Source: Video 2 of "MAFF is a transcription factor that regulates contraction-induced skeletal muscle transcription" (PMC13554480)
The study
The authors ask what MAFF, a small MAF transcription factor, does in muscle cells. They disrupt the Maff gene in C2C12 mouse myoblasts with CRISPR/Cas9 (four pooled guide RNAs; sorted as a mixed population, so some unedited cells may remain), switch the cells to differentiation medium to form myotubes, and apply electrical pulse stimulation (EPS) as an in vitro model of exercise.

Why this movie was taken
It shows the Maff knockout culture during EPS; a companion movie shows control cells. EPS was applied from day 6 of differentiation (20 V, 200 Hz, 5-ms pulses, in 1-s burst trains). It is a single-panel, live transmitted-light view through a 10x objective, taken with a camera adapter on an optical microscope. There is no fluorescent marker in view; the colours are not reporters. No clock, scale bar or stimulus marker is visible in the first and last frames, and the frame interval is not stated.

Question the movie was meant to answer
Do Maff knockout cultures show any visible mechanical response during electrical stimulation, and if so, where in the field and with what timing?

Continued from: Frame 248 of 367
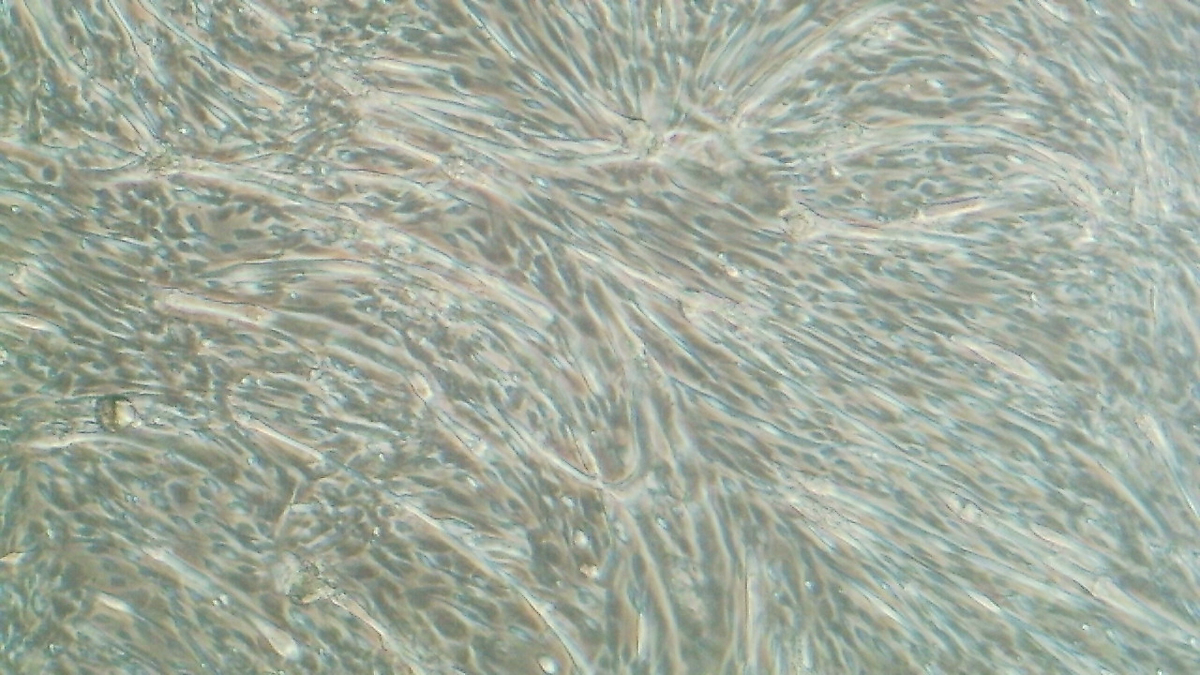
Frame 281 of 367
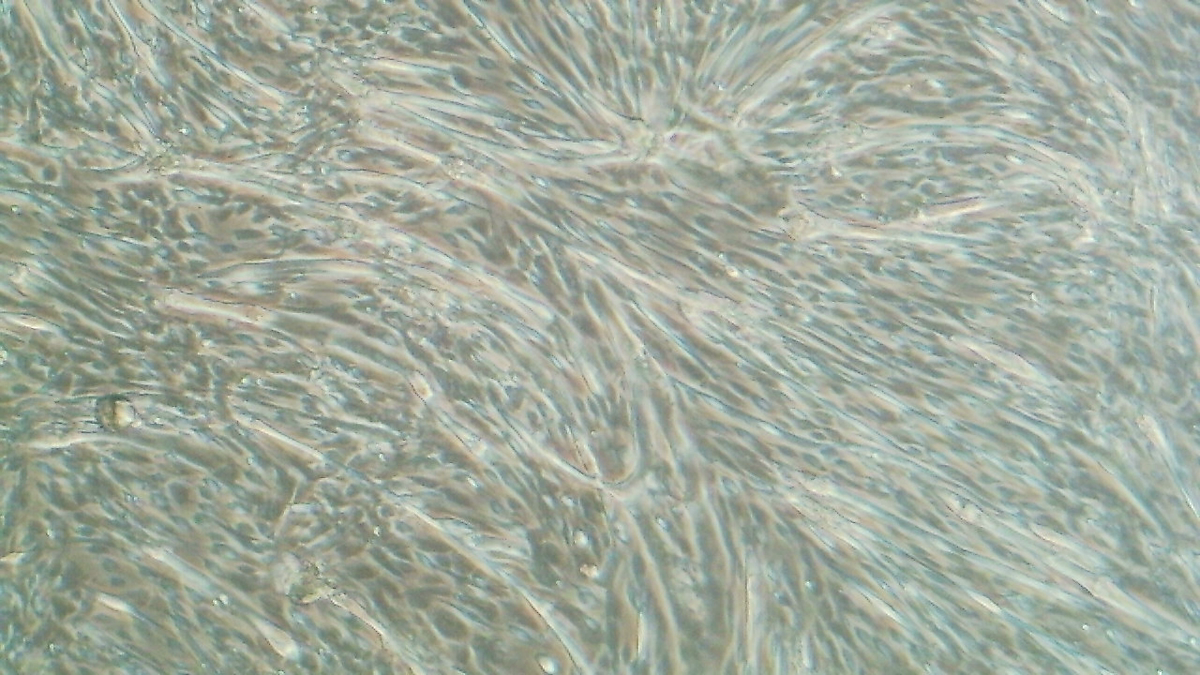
The knockout sheet relaxes, rests, and may be starting its next contraction as the interval ends. The diagonal bundle keeps its full shift until about frame 254, falls to less than half at 255 and is back in place by about 261. The cells at the larger focus and in the patch return with it, and the patch regains its narrow ridge beside a sharper dark edge.

The ridge is therefore the resting shape, reached once SERCA has cleared calcium and cross-bridges have let go. Fibres on the opposite side return and rest over the same period.

At frame 280 the bundle, its far end and the larger focus show a faint shift, about a fifth of a full pull, in the usual directions. It is above the variation seen at rest and comes 38 frames after the last onset, so it is probably the first take-up of the next contraction. Most of the sheet is still at rest at frame 281.

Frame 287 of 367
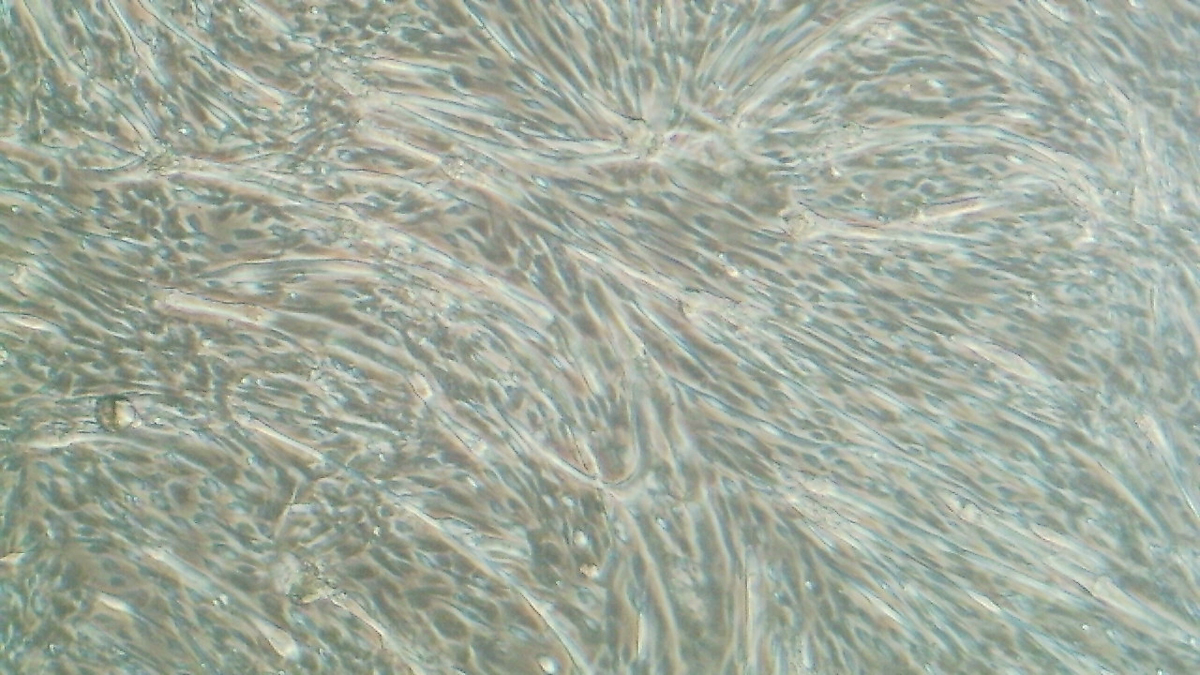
The knockout sheet contracts fully in this interval. By frame 287 the faint movement present at frame 281 has become a complete pull: the diagonal bundle shifts sideways toward the foci, its far end draws back along its axis, and the cells at the larger focus slide toward the neighbouring patch. In that patch the pale ridge broadens and the dark material beside it loses its crisp edge.

The broader form is thus the pulled state, produced as myotubes on either side shorten and tilt or thicken the cells between them. Separate fibres on both sides of the culture move in the same step, and the displacement is as large as in any earlier cycle, so the excitation–contraction machinery of these fibres has not tired.

The slight change in overall crispness does not account for this, since the fibres move in different, repeatable directions while the aligned field beyond the second focus stays still. The timing continues the rhythm and makes random twitching unlikely, but no pulse marker links it to a burst.

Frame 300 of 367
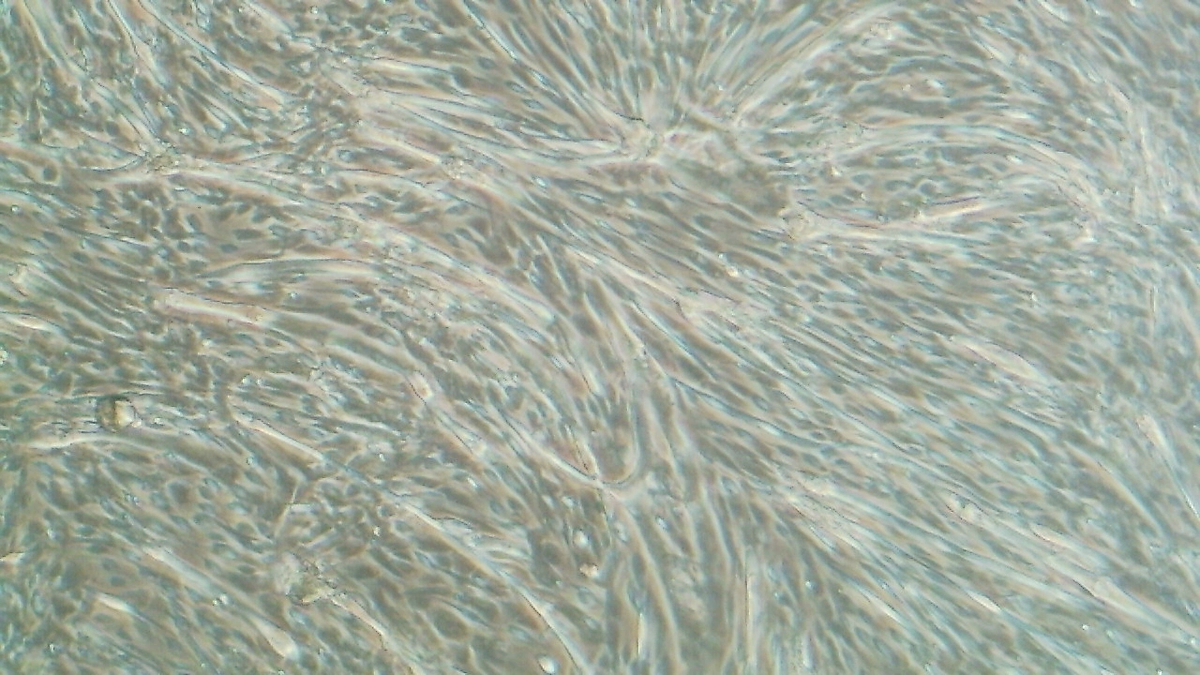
The knockout sheet relaxes from the contraction at frame 287. The diagonal bundle and the cells at the larger focus are about halfway back at frame 293 and close to their resting positions at 300. Beside the larger focus, the pale material narrows again into a curved ridge and the adjoining darker patch regains its firmer edge. The fibres on both sides of the culture return over the same steps.

The graded return fits calcium falling as SERCA refills the sarcoplasmic reticulum, so that cross-bridges detach progressively and the stretched neighbours recoil. The patch recovers a little ahead of the bundle, as it did in the first cycle, perhaps because the bundle's fibres relax more slowly or carry a stiffer load.

The fibres regain their places, which shows that their anchors held. With pull and release both clear and repeatedly seen, contraction is established for part of this culture; its trigger is still inferred, and some of the fibres could be unedited.

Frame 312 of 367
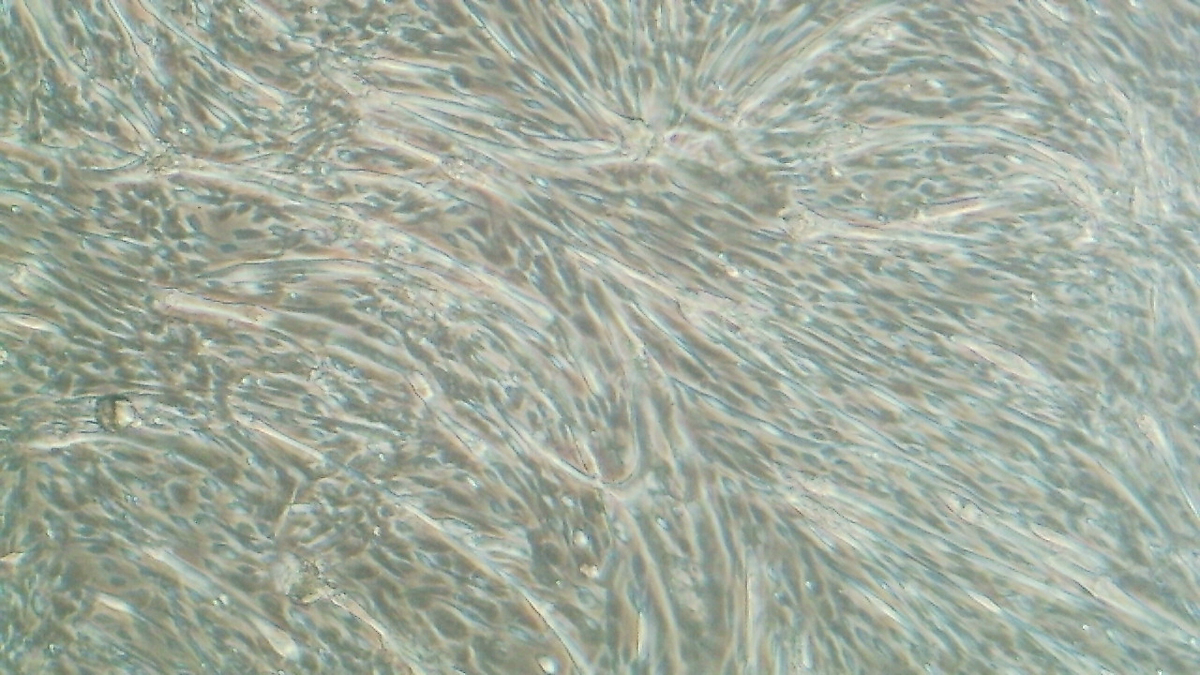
The knockout sheet is at rest in this interval. The diagonal bundle, the cells at the larger focus and the patch between the two foci stay within the small variation they show between contractions, and the patch keeps its ridged form. Slight tonal differences there do not come with any displacement.

On the opposite side of the culture, the broad pale fibre, the short straight ones and the rounded cell also hold their places. Of these, none moved clearly in the earlier contractions either, so they are either not excited, too immature to shorten, or held nearly isometric. Their neighbours that do contract are now relaxed as well.

The pause lasts longer than the contraction before it, as in earlier cycles. During it, SERCA would complete the refilling of the calcium store, which would help the next pull to reach the same size.

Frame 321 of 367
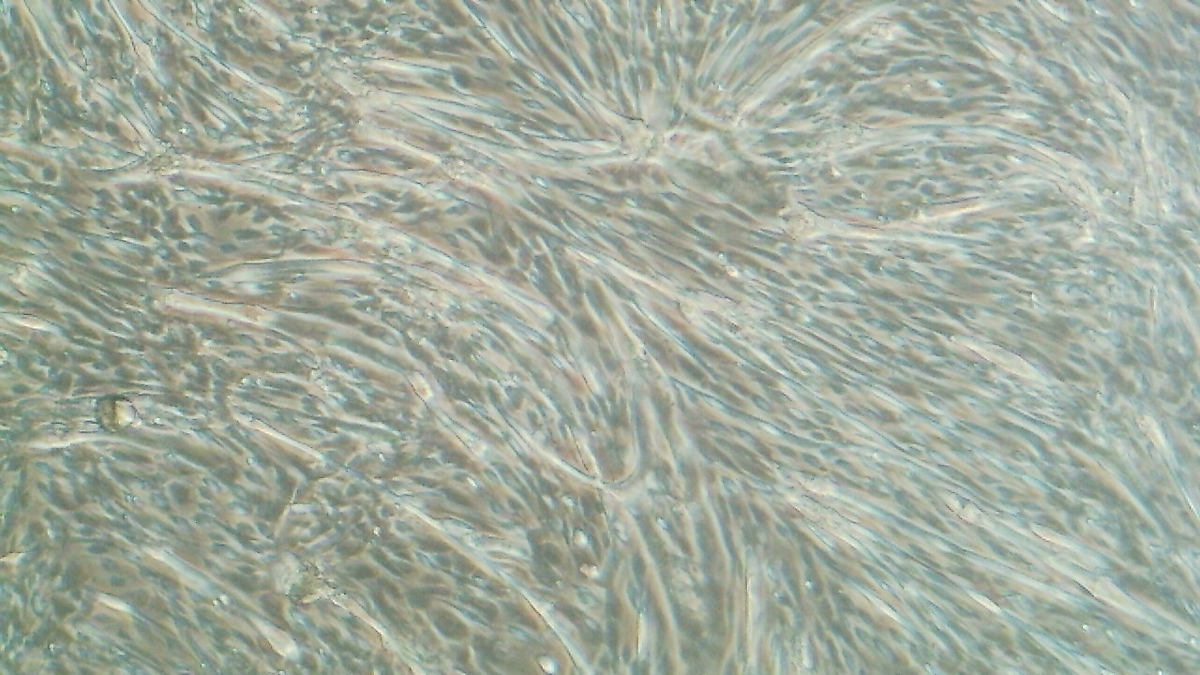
The knockout sheet remains at rest. The diagonal bundle, the cells at the larger focus and the ridged patch between the two foci hold their positions, and so do the fibres on the opposite side that shift during contractions. The broad pale fibre and the short straight ones, probably myotubes, keep their length, and the rounded cell is not tugged. Small differences in sharpness are spread over the cells and follow no fibre axis.

The contractile fibres are thus in the relaxed part of their cycle, with calcium presumably stored and cross-bridges mostly detached. Their stillness now differs from that of the broad pale fibre and the short straight ones, which have not joined any contraction so far. Those fibres may fail to complete excitation–contraction coupling, lack aligned sarcomeres, or pull without moving their anchors.

About 34 frames have passed since the last full pull, so at the rhythm seen so far another should be close.

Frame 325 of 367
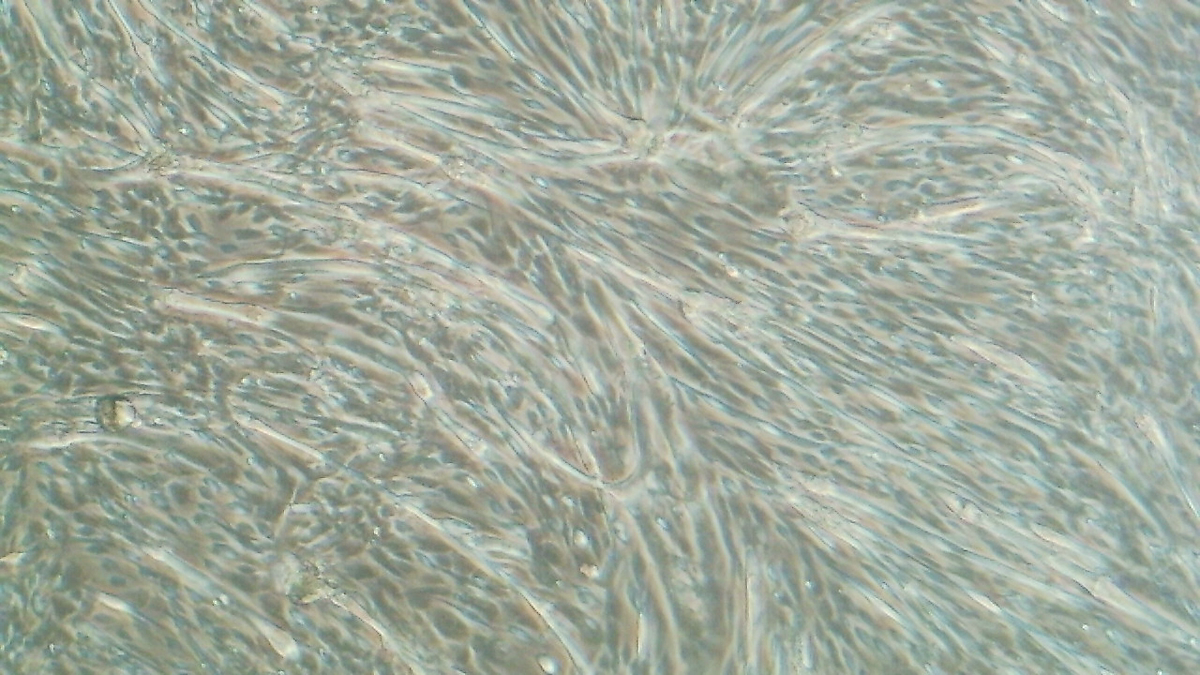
The knockout sheet contracts again. At frame 325 the diagonal bundle shifts sideways, its far end draws back along its axis, the cells at the larger focus slide toward the neighbouring patch, and the pale ridge in that patch spreads as its dark border pales. Fibres on the opposite side of the culture move in the same step. The second focus is pulled only slightly.

The onset follows the full pull at frame 287 by 38 frames, which continues the regular rhythm. Such timing, and the joint start of fibres that are not visibly connected, fit pacing by a common stimulus better than independent spontaneous releases. A network of electrically coupled or mechanically linked cells could also synchronise, though the still areas between the moving fibres make that less likely.

The pull is as strong as before, so repeated activity has not exhausted the calcium stores or cross-bridges. The steeper fibres below the bundle again take no clear part.

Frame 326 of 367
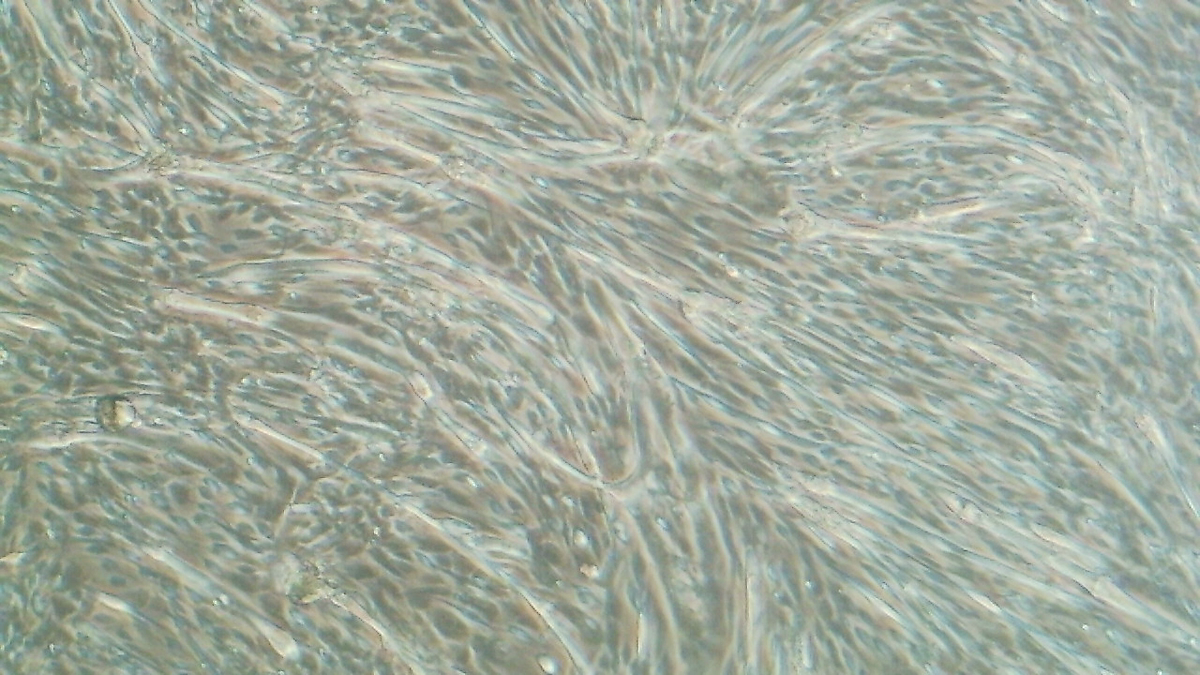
The knockout sheet holds its contraction over this single-frame step. The diagonal bundle, the cells at the larger focus and the broad, pale form of the patch between the two foci keep the positions reached at frame 325, and so do the shifted fibres on the opposite side. The short straight fibres there, which have not joined the contractions, keep their length, and the rounded cell stays put on the sheet.

Held displacement means that cross-bridges are still attached or that the load has not yet recoiled, with calcium probably still high near the sarcomeres. The step adds little, because both frames appear to come from the same camera image. The slight softening is spread over all cells alike and is image refresh, not force.

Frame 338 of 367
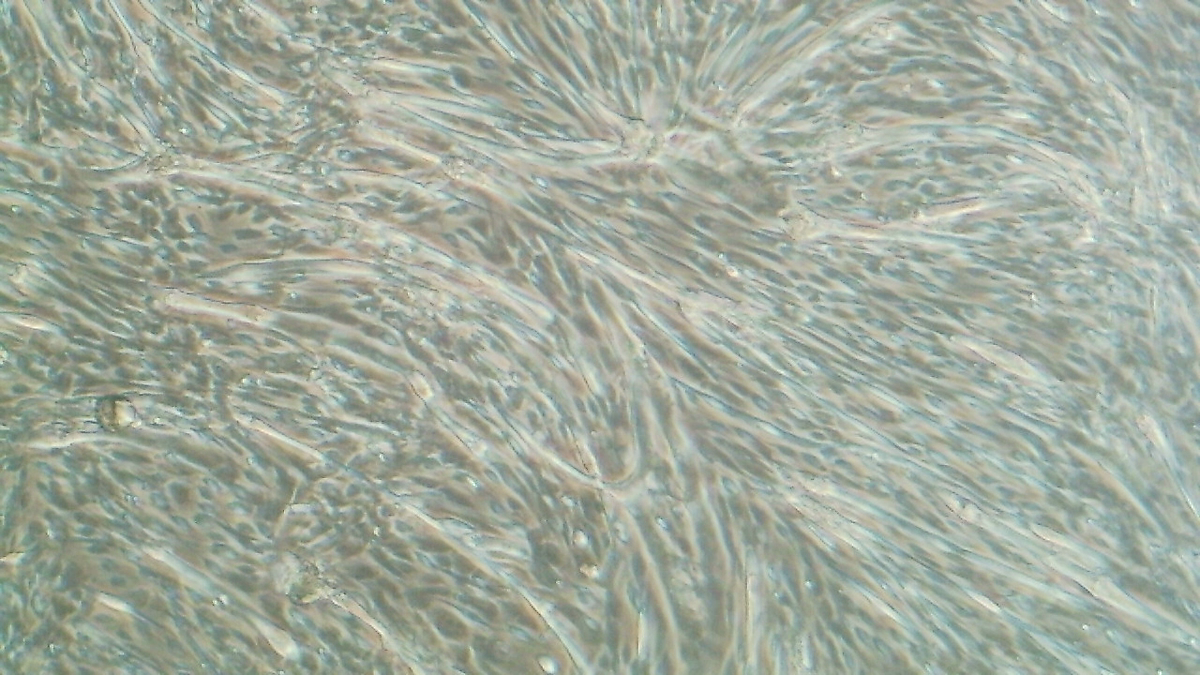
The knockout sheet holds its contraction at first, then relaxes. The diagonal bundle and the cells at the larger focus stay fully shifted to about frame 331, lose about a quarter of the shift at 332, and retain only about a fifth at 338. The patch between the two foci recovers sooner: the pale material gathers back into a curved ridge against the darker patch. Fibres on the opposite side release over the same steps.

The sharper ridge is therefore the return to rest, not a new pull. Falling calcium and cross-bridge detachment would let the fibres lengthen, with recoil of the attached cells restoring the patch between them. The bundle's lag behind the patch repeats the order seen in earlier relaxations, so it is probably a property of those fibres or of their load.

From onset to near rest takes about 13 frames, roughly a third of the cycle, as in other cycles. The steeper fibres below the bundle do not move at any stage.

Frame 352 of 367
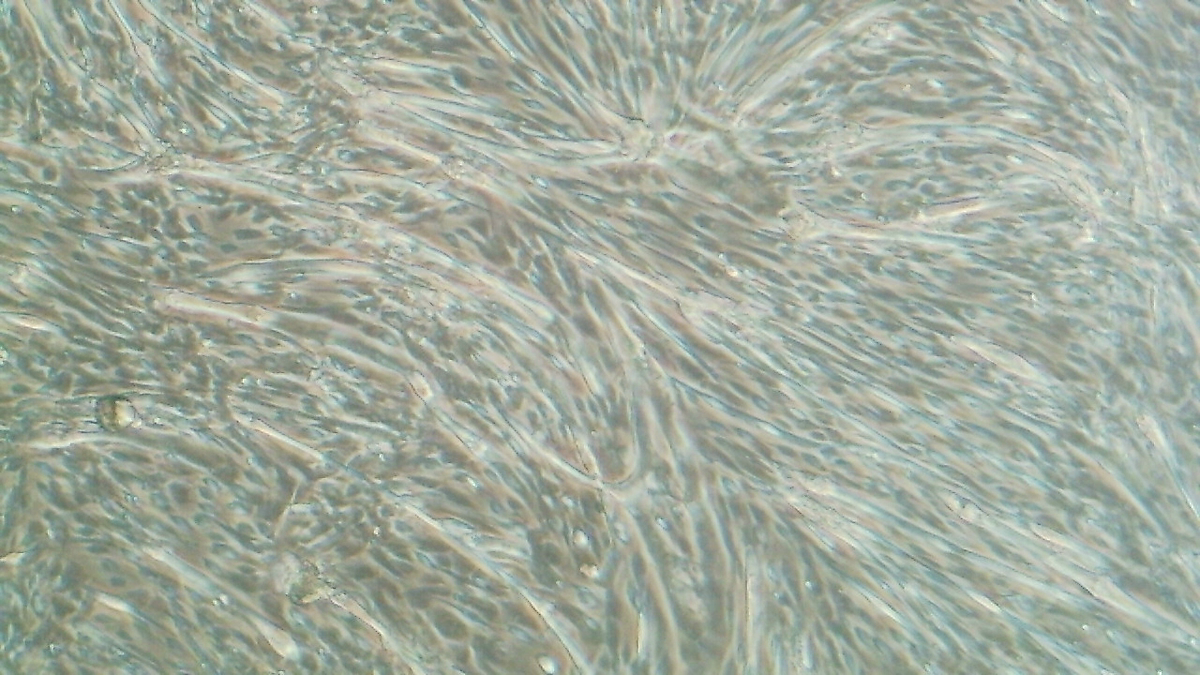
The knockout sheet completes its relaxation and rests. The small residual shift left in the diagonal bundle and at the larger focus at frame 338 has gone by about frame 344, and the patch between the two foci keeps its well-bounded ridge to frame 352. The darker, better separated outlines above the larger focus come without any displacement, so they do not show a further release.

On the opposite side, the fibres that contract are back in place, and the broad pale fibre, the short straight ones and the rounded cell have not moved. SERCA has presumably returned calcium to the store and the sheet waits for its next trigger.

Full recovery after so many cycles shows that the contractions leave no lasting shortening or detachment at this resolution. The fibres that never move remain unexplained: poor activation, immature sarcomeres or firm anchorage are all possible.

